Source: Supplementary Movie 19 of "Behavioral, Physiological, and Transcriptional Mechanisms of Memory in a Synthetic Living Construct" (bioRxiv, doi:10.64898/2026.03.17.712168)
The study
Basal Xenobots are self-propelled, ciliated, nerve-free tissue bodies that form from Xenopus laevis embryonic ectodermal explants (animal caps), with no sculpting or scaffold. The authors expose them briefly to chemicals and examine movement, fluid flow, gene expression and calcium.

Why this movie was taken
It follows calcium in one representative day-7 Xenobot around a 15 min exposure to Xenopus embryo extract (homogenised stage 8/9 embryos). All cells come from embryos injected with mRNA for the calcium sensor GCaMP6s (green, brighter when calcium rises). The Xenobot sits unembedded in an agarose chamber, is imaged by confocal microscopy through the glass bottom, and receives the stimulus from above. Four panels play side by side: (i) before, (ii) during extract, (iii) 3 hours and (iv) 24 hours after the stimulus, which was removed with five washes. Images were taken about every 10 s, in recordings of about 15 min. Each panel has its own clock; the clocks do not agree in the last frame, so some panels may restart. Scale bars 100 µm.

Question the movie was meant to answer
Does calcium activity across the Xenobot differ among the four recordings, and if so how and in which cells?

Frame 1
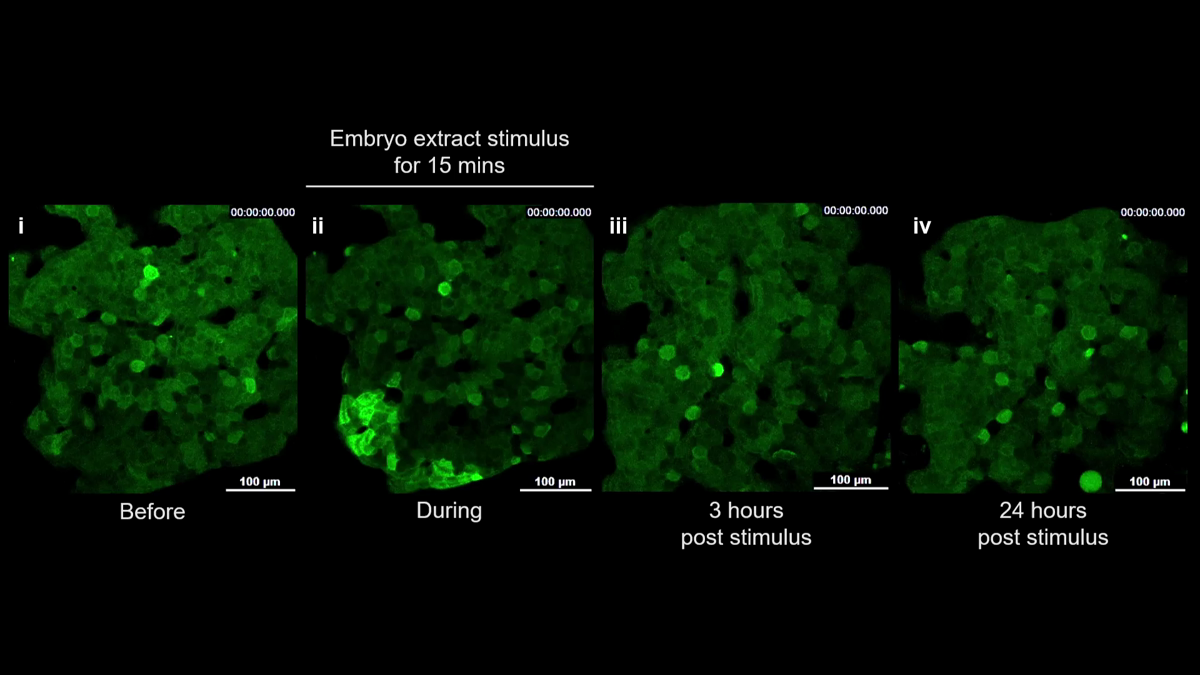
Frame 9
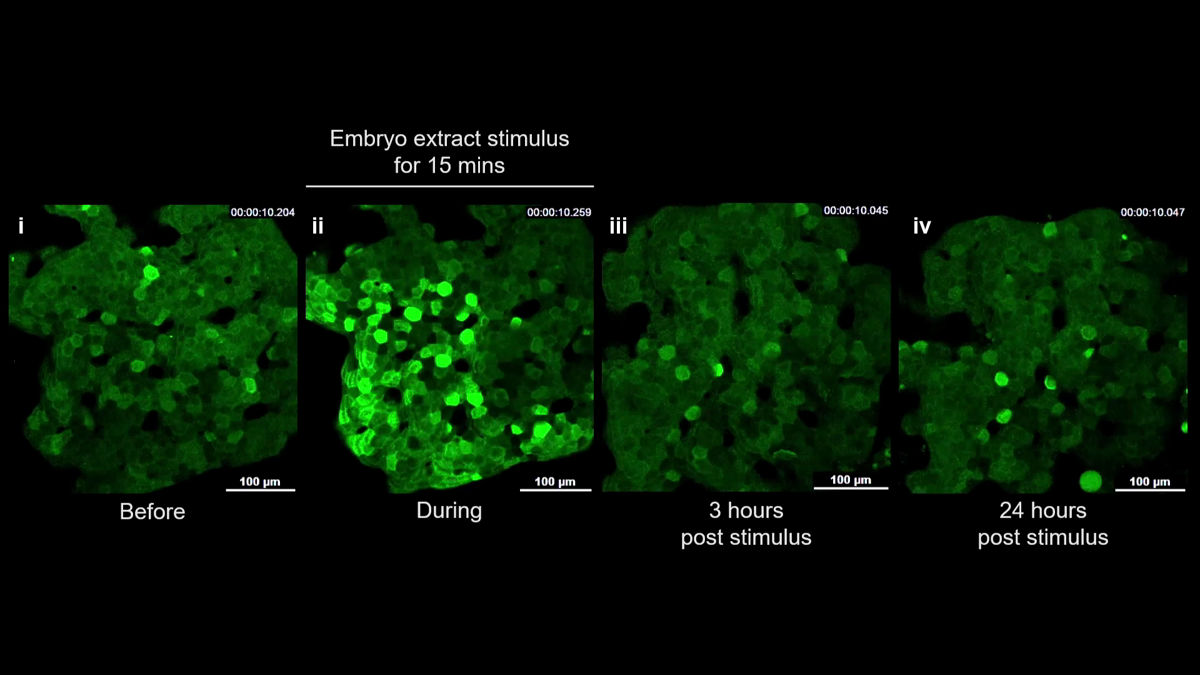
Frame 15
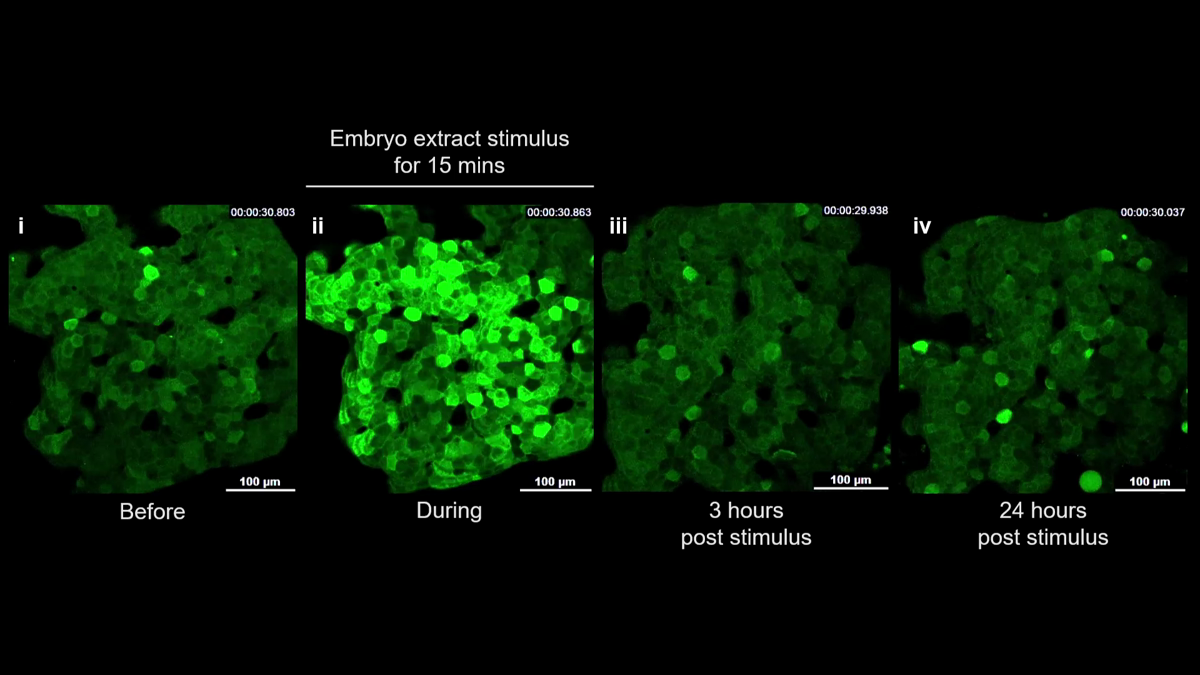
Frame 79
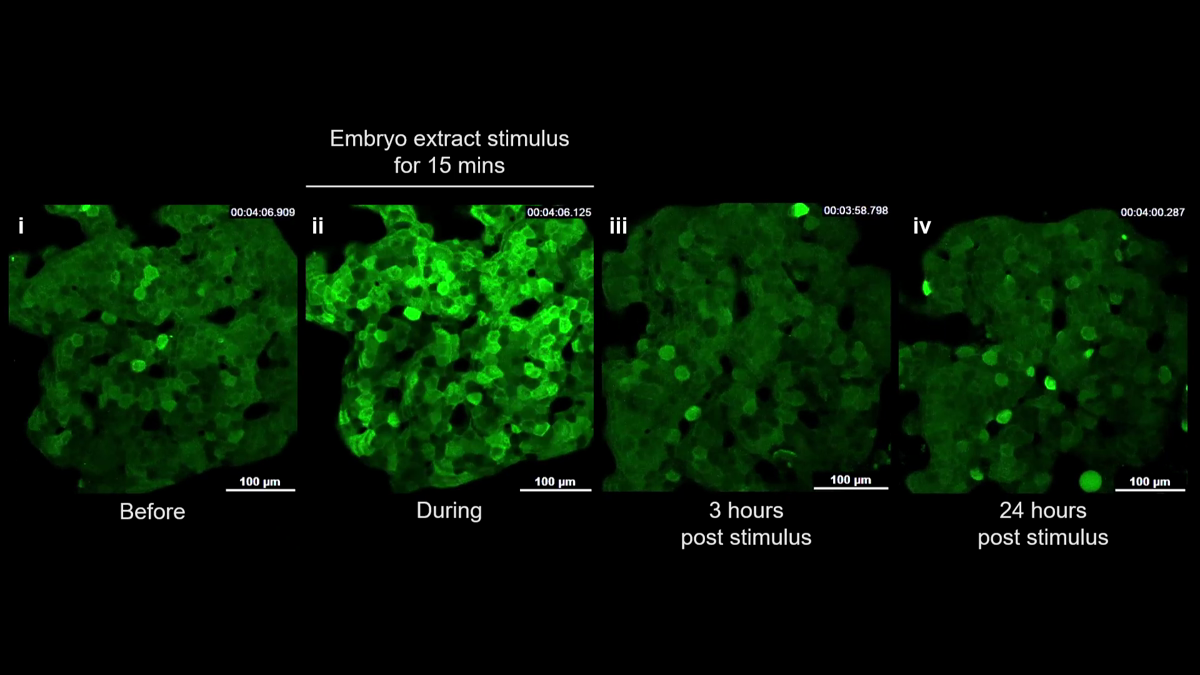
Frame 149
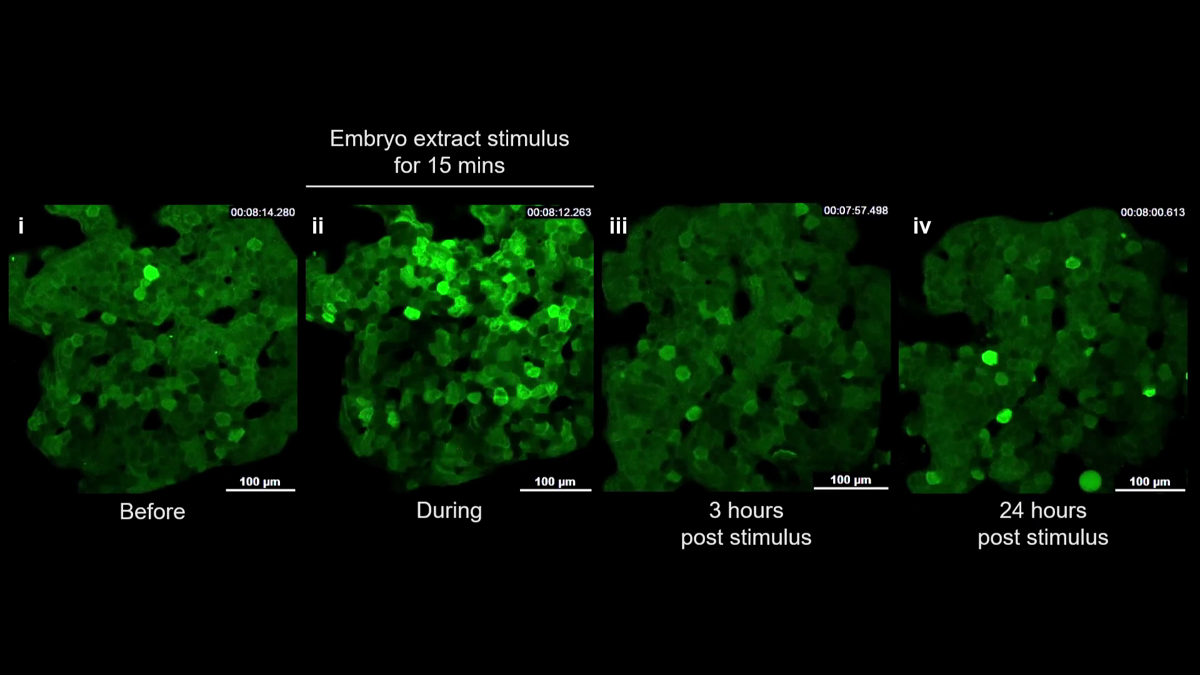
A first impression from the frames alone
Isolated compact cells respond ahead of sheet cells, as candidate chemosensory cells. Seen: at 10-20 s compact cells are intense among dim neighbours, and those neighbours brighten by about 30 s. Notes measured only about a quarter leading their surroundings, against an eighth at random places. Inference: these cells may have more receptors or a lower threshold, and could release ATP that recruits the sheet. In Xenopus skin, ionocytes and small secretory cells are scattered small cells, but identity is not shown. More sensor per cell would exaggerate both lead and amplitude.

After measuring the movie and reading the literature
Early-lit cells look like a ragged calcium front
When embryo extract reached this one frog-skin Xenobot, 12 of 544 outlined cells lit up with calcium amid still-dim neighbours, about one frame (10 s) early, but they were not smaller than nearby cells and nothing yet marks them as a special sensing cell type.

Cell identity, faster timing and ATP dependence cannot be tested in this movie, so the chemosensory reading stays unsupported rather than disproved.

Embryo extract lights up most of this Xenobot within about a minute, from lower left to upper right at roughly 8-11 um/s. The question was whether compact cells answer ahead of the sheet and recruit it.

The picture is real. At 10 and 20 s discrete cells are intense beside dim neighbours. But the cited frames hold three real samples, 10 s apart, and in one sample the front moves 80-110 um, several cell widths. A one-sample lead is the smallest difference the recording can show.

Of 489 cells timed at 30% of their own rise, 22 lead a local front by at least one sample and 29 lag; none lead by two, although three do at the 50% level. A strict search finds 12 lone bright cells among 544; shuffling the onset residuals also predicts 12, though a looser rule finds 32 against 24 (19-31). That shuffle keeps the spread of onsets, so it cannot exclude a sensitive subset. A planted one-sample advance was recovered. The 'quarter leading' reappears with interpolated times and shrinks without saturated cells.

The 12 are not smaller than their neighbours (185 against 194 um2), which does not favour ionocytes or small secretory cells. They peak higher, and four saturate. Baseline brightness does not predict lead, so extra sensor probably explains amplitude more than timing (inference). Cells that fluctuated more before the stimulus lead slightly (rho 0.14-0.22); this is absent in the twelve.

Recruitment is undecided. Still-dim cells ahead of leaders brighten more than matched controls. A model without recruitment reproduces much of that, leaving p of 0.03-0.05 for cells ahead and 0.22 or 0.03 for all neighbours, among several tests. Onset residuals around leaders are near zero.

The ATP movie also shows isolated early cells and an early excess (27% against 17%), without a planar front and with heavy saturation. Unstimulated Xenobots and embryo skin show isolated bright cells.

The paper plots variance and correlation, not onset order. Nearest in print: injury signals raise calcium in uninjured Xenopus embryos; lysate acts through ATP and P2Y2. Chemosensory cells that start epithelial calcium waves are established in mouse trachea; nothing equivalent is shown here. My conclusion is a ragged response front, about 70% likely, in one animal.

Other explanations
1. A distinct chemosensory type (ionocyte or small secretory cell), about 7%. For: discrete strong responders; looser leader count above the null. Against: 12 leaders not smaller, no excess early tail; no marker available.
2. Excitable or primed cells of any type respond slightly earlier, about 30% as a minor contributor (not exclusive of the main account). For: lead against prior fluctuation, rho 0.14-0.22. Against: tiny, one Xenobot, absent in the strict set.
3. Leaders recruit cells ahead, for example by ATP, about 12%. For: still-dim cells ahead of leaders are brighter next sample than matched controls (2.23x against 1.51x, n=10, p=0.013; looser rule n=28, p=0.0004; all neighbours n=31, p=0.007). Against: a model without recruitment gives much of this (ahead: observed 0.75, null median 0.33, 95th percentile 0.57, p=0.03; looser p=0.05; all neighbours p=0.22, looser 0.03), among several tests, and onset residuals of neighbours around leaders are near zero (-0.008 sample at 30% onset, -0.18 at 20%). ATP itself untested.
4. Spontaneous flashes coinciding with the front: a small share at most; 0.33 onsets of at least 2x per frame over the field before extract against 9 strict leaders in one sample.
5. Clipping exaggerates lead: supported as a contributor; removing saturated cells weakens it.
6. Optical section or overlying cells: not testable.

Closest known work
Nearest: PMC10794468 (opened, passages): GCaMP6s in Xenopus embryos; injury of one embryo raises calcium in an uninjured neighbour, reduced by suramin; an ATP bolus also raises calcium, with different dynamics. Same: conspecific damage signal and calcium rise. Left as new: only single-cell raggedness of the front in one Xenobot.
PMC12516192 (opened, passages): Xenopus lysate contracts embryonic epithelium through ATP/UTP and P2Y2, beginning 10-20 s after application. Differs: reads contraction; no early-responder cells in the passages read.
PMC10396310 (opened, passages): mouse tracheal brush cells sense succinate and start calcium waves (2.1-15.8 um/s) through acetylcholine, then gap junctions. The established form of the proposed idea, with identified cells and knockouts; neither exists here.
PMC11942550 (opened, passages): spontaneous calcium bursts in developing Xenopus skin, mostly multiciliated cells, occasionally other intercalating cells.
PMC10918254 (opened, passages): excitable wound calcium waves in Xenopus embryos.
PMC12015265 (opened, passages): basal Xenobot transcriptome; no chemosensory cell identification in the passages read.
PMC11514049 (abstract in search only): small secretory cells in tadpole skin.

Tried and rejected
A first pass used the wrong panel crop and included caption text; corrected in a check. The first panel i to ii shift had the wrong sign; corrected in a check (residual warp about 2 px, correlation 0.77), and prior-activity results use the correction. Interpolated onset times overstate lead when a cell jumps in one sample, so I switched to whole-sample onset. An apparent neighbour advance around leaders of 4-5 s (within 22 um, which can include fragments of the same cell) vanished when neighbours nearer than 14 um were excluded. The first power test planted shifts in cells that could not move earlier (34% passing); repeated in cells with onset at sample 2 or later. The first matched recruitment comparison used one control each (2.74 against 1.72); replaced by multiple matching and a permutation null.

